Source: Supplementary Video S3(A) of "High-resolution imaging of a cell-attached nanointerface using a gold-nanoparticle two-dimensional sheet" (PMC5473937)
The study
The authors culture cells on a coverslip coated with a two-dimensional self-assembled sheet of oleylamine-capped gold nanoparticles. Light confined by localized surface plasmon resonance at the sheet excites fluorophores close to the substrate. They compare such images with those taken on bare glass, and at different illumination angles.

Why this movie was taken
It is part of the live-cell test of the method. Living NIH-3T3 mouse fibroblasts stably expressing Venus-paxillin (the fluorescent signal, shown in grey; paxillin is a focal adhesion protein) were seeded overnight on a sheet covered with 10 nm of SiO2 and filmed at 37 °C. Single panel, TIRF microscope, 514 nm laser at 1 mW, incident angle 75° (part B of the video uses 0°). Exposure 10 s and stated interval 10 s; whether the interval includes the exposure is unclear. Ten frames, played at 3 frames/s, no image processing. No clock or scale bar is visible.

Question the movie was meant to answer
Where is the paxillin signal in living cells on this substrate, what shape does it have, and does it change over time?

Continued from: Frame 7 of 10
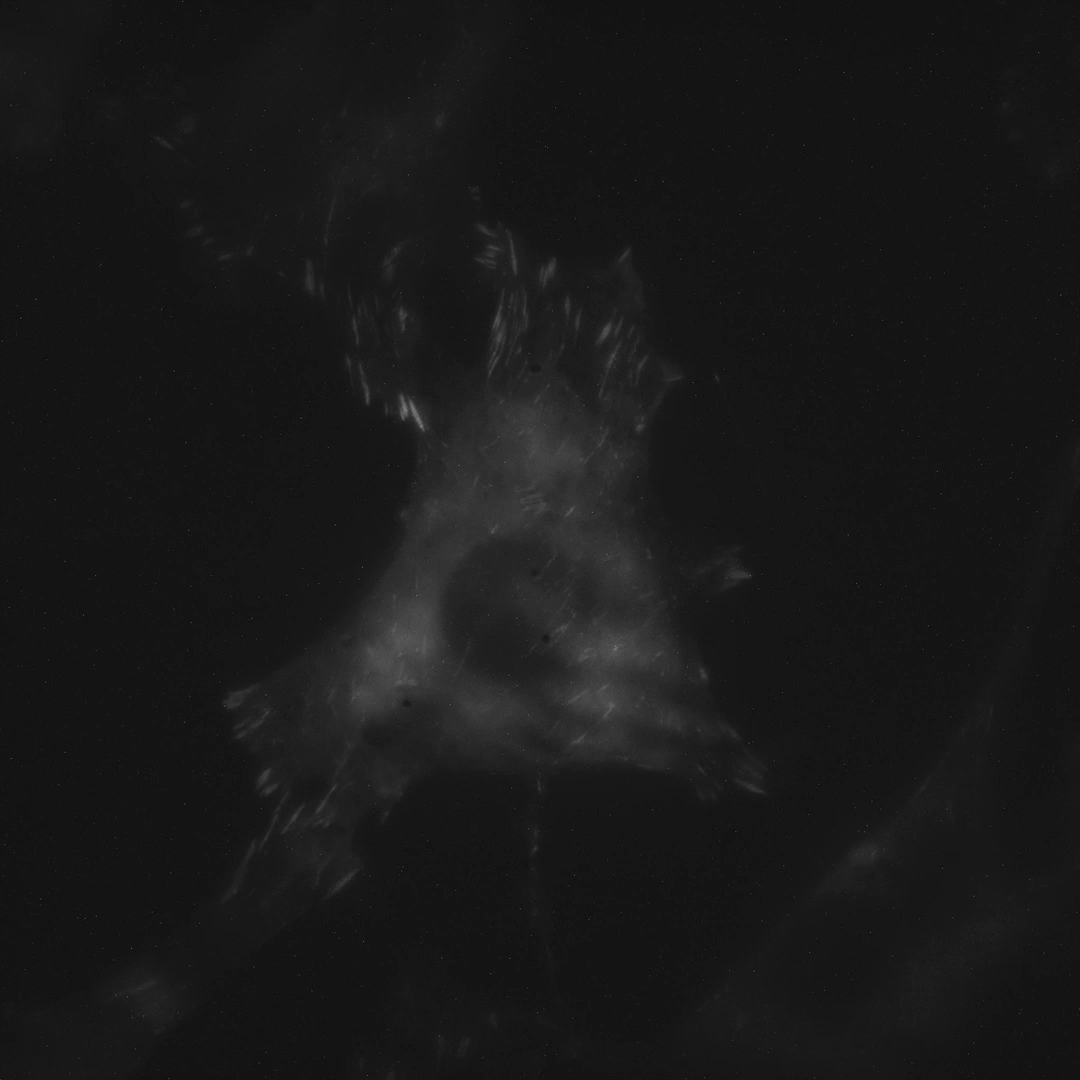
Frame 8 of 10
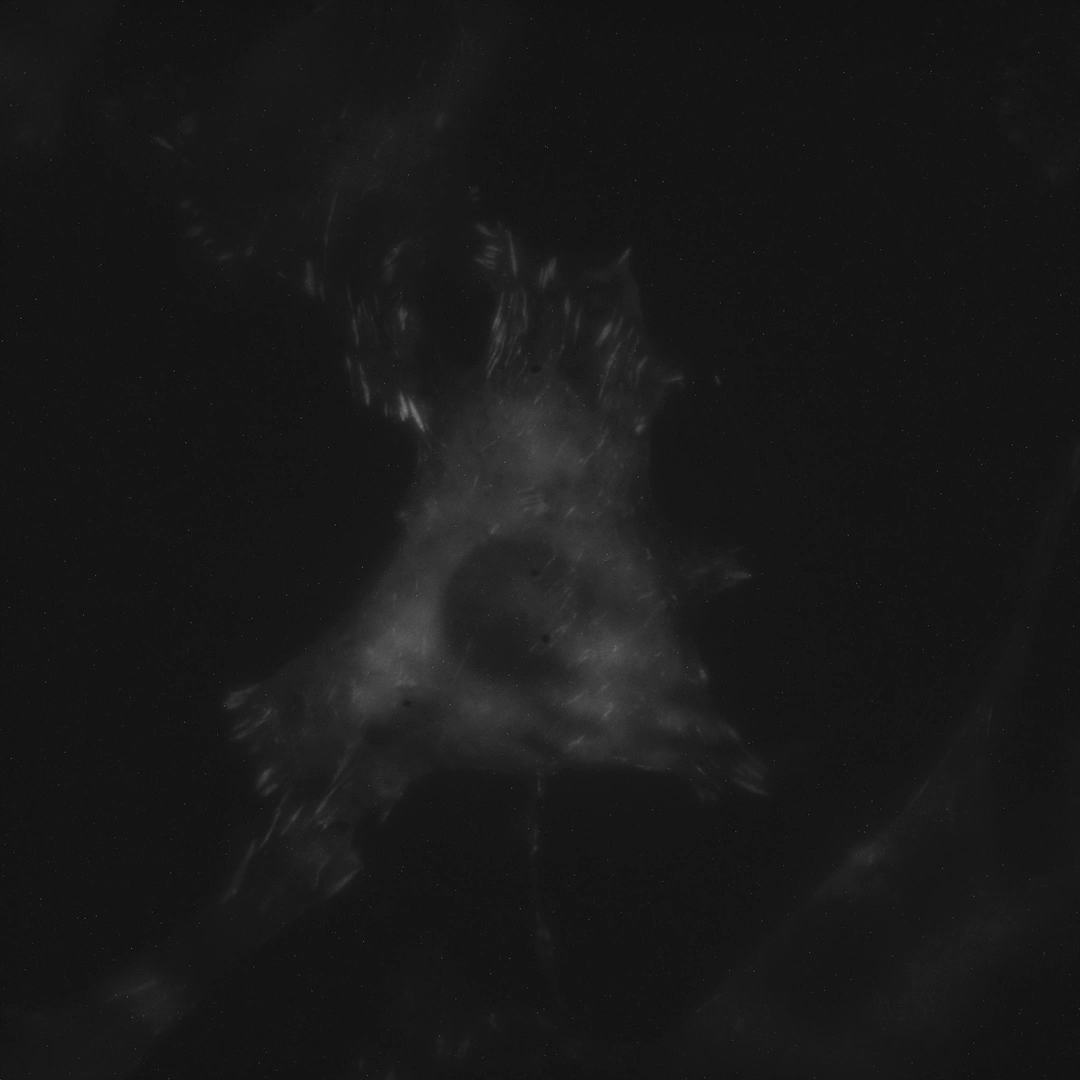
The fibroblast draws in thin membrane at one side corner of the broad lobe while its anchors hold. The triangular web there shrinks around a Venus-paxillin streak that stays in place and becomes slightly brighter, and the margin behind it recedes toward the long plaques. Poorly anchored lamella has probably retracted or lifted around a small adhesion that is still gaining paxillin. The isolated spot beyond the corner keeps its position and brightness on its fine line, as a contact on a thin process might.

The side arm's tip plaque loses nearly another third of its contrast without sliding inward, favouring gradual disassembly or lifting over a momentary fluctuation. Plaques at the cell's lower corner on the same side also dim, while the new streaks on the flank between them strengthen. Anchorage on this side is being redistributed.

On the strand at the concave edge, the swelling brightens and moves outward along the joined processes, past the former gap, while the spots near the body stay fixed. Membrane or cytoplasm is probably travelling along the strand toward the neighbour.

Beside the nucleus, the dark gaps between diffuse bands partly fill in over unmoved plaques, again fitting changing cytoplasmic height.

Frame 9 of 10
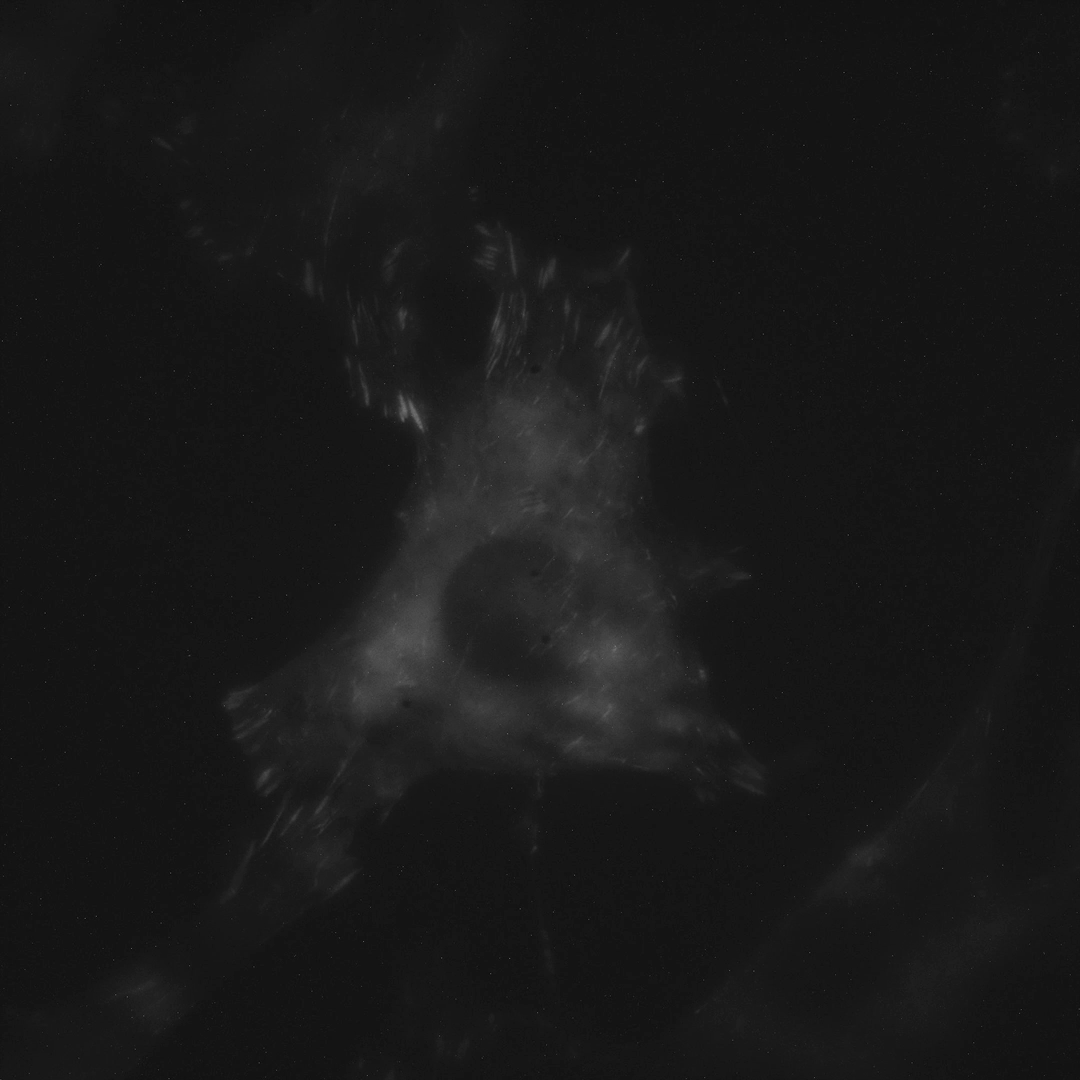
The fibroblast's thin margin at the side corner of the broad lobe is fluctuating rather than steadily retracting. Faint membrane again fans out around the Venus-paxillin streak, which brightens further, so last frame's withdrawal was at least partly reversible; the cell may be re-extending a small lamella or lowering it back to the sheet around the same adhesion. The isolated spot beyond it stretches and shifts outward along its fine line, so it is not a fixed contact and better fits material moving along a thin process.

The side arm's tip plaque barely changes in this step, at about half its starting contrast. The long plaques of the broad lobe keep their places but go on dimming slowly, as if losing paxillin or focus. On the strand at the concave edge, the swelling moves outward again and weakens, and the link behind it fades, while the spots near the body stay. Parts of the strand are probably lifting from the sheet as the swelling passes.

Beside the nucleus, diffuse signal regathers into a brighter patch over unmoved plaques, so cytoplasm or membrane height is probably still shifting.

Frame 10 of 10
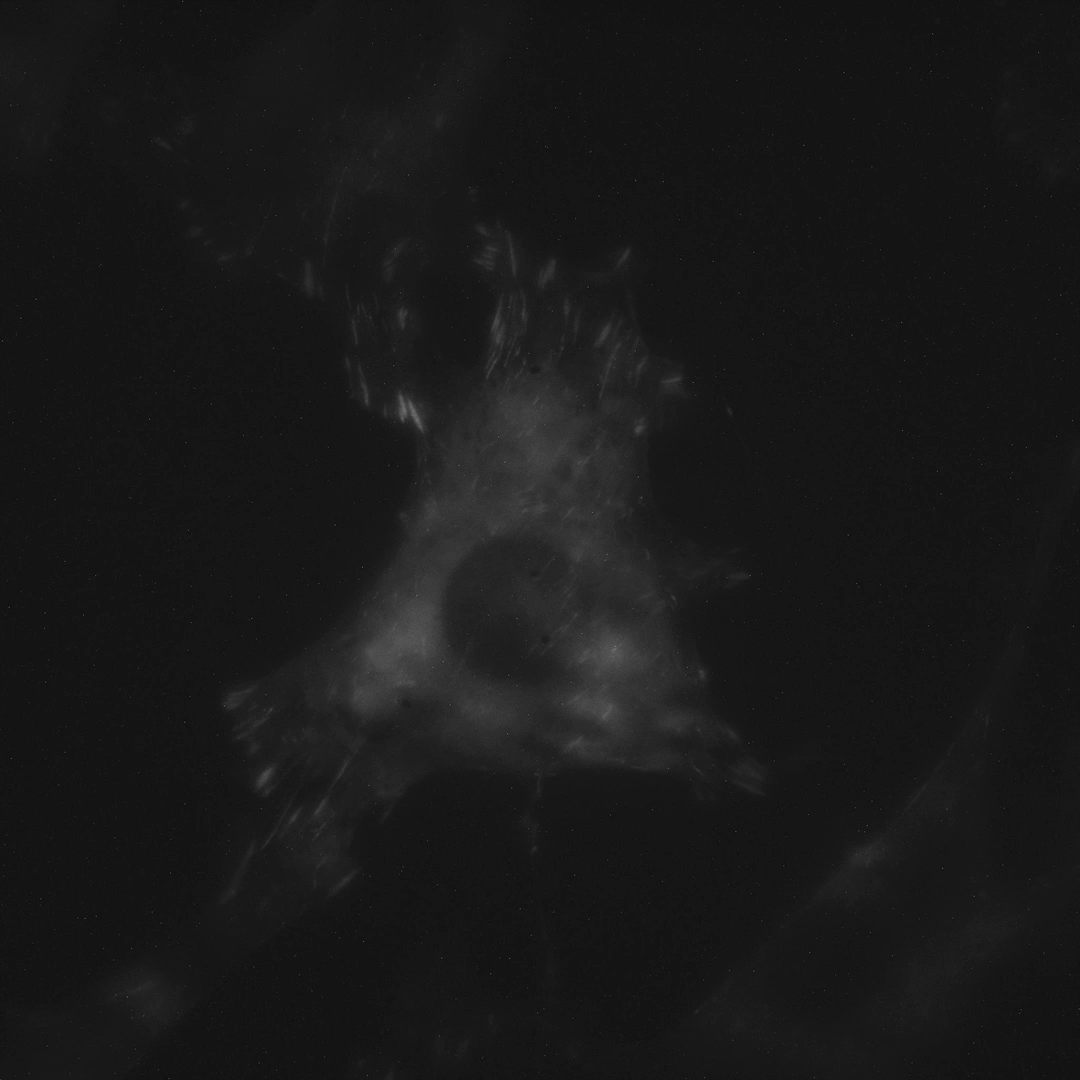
The fibroblast ends the sequence with its main grip intact and its thin margins still changing. At the side corner of the broad lobe, the Venus-paxillin streak stands out within a small membrane fan, supporting a persistent adhesion around which lamella retracts and returns. Between the lobe's outer corners, however, the thin web fades while the corner streaks stay put, so membrane has probably lifted or withdrawn there.

On the strand at the concave edge, the swelling has moved further toward the neighbour and almost faded, although the spots near the body remain in place. The strand is probably held at its base by small contacts while its outer part loses close contact with the sheet. Beyond the lobe, the isolated spot is compact again and a little further out along its fine line. The side arm's tip dims again but stays in place, so disassembly remains unproven.

Over these few minutes, the long plaques persist with little movement, as expected of mature adhesions, although many have lost a third or more of their contrast. Thin processes change within single intervals. Shifting diffuse signal around the nucleus is more likely cytoplasm or height change than adhesion turnover. The cell shows no clear net migration.

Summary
NIH-3T3 fibroblasts hold the substrate through integrin adhesions, where paxillin is a signalling scaffold beside the links to contractile actin. Frame times depend on whether the 10 s interval includes the exposure; the last frame starts at about 90-180 s.

The central cell kept its overall position and its long plaques stayed put, although a typical plaque lost about 40% of its contrast by the end while diffuse signal in the body stayed level. Slow paxillin loss, bleaching and slight defocus could all contribute. The side arm changed most. Its inner plaques lost more than half their contrast by frame 3 (20-40 s) and over 80% by frame 5; the tip held to frame 6 (50-100 s), then faded in place to about 40%. Meanwhile the notch behind the arm filled and small new streaks marked the straighter flank (frames 6-8). At the broad lobe, faint patches (frames 3-4) became pointed corners whose paxillin streaks grew several-fold; the side corner's web narrowed by frame 8 and partly returned. The process at the concave edge grew from frame 1 to 6, left a spot that stayed in place from frame 4 to 10, and met a neighbour's process at frame 7; a swelling then moved outward along the strand. Diffuse signal shifted over fixed plaques throughout.

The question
Mostly answered. Venus-paxillin concentrates in slender, elongated plaques fanned along the broad lobe and at the cell's corners, with smaller plaques and spots beneath the body (frame 1). The authors link the elongated look to the long exposure; but plaques point in different directions and keep their places, so drift or sliding is unlikely to be its main cause. Diffuse signal, probably cytosolic paxillin, surrounds the nucleus, so the image is not confined to adhesions.

The pattern changes over time: most plaques keep their place and shape, the side arm loses signal, and new streaks form at the lobe's corners, on the flank and along the thin process. Without actin, membrane or height markers, dimming cannot be assigned to disassembly, lifting or bleaching. In the companion movie of another cell at 0°, plaques bright at the start faded by about a third while others brightened, so slow fading is not special to this cell. Molecular exchange is not measured, and this movie alone cannot show what the nanoparticle sheet contributes.

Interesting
1. The side arm loses paxillin from its inner part first and its tip last (frames 1-10), while new small contacts form on the flank behind it. The inner loss, more than half in 20-40 s, is far faster than the mean disassembly rate of about 0.02 per minute measured for longer-lived paxillin adhesions in NIH-3T3 cells [PMC3136503], so peeling or lifting probably contributes. I am sure of the order, less of the cause. Filming paxillin with a membrane marker and interference reflection, with and without a ROCK inhibitor, would test this.

2. Streaks grow where the lobe's thin margin forms corners, and the side-corner streak keeps gaining paxillin while its web shrinks and returns (frames 4-10). In rat fibroblasts, filopodial adhesions matured only where the nearby lamellipodium protruded and retracted in cycles [PMC4167701]; something similar may happen here. My confidence is moderate; longer imaging with talin and actin markers could distinguish adhesions from folds.

3. The thin process extends, leaves small fixed contacts and meets a neighbour's process, after which a swelling travels outward and fades (frames 1-10). It may be probing or contacting the neighbour. I am fairly sure of the movement, unsure of true contact. Differently coloured membrane labels in the two cells would test it.

4. Diffuse signal beside the nucleus reorganises into bands and patches over fixed plaques (frames 1-10). Cell height or cytoplasmic exclusion by organelles probably changes. I am sure of the shift, unsure of its cause. A free cytosolic fluorescent protein with varied illumination depth would test it.

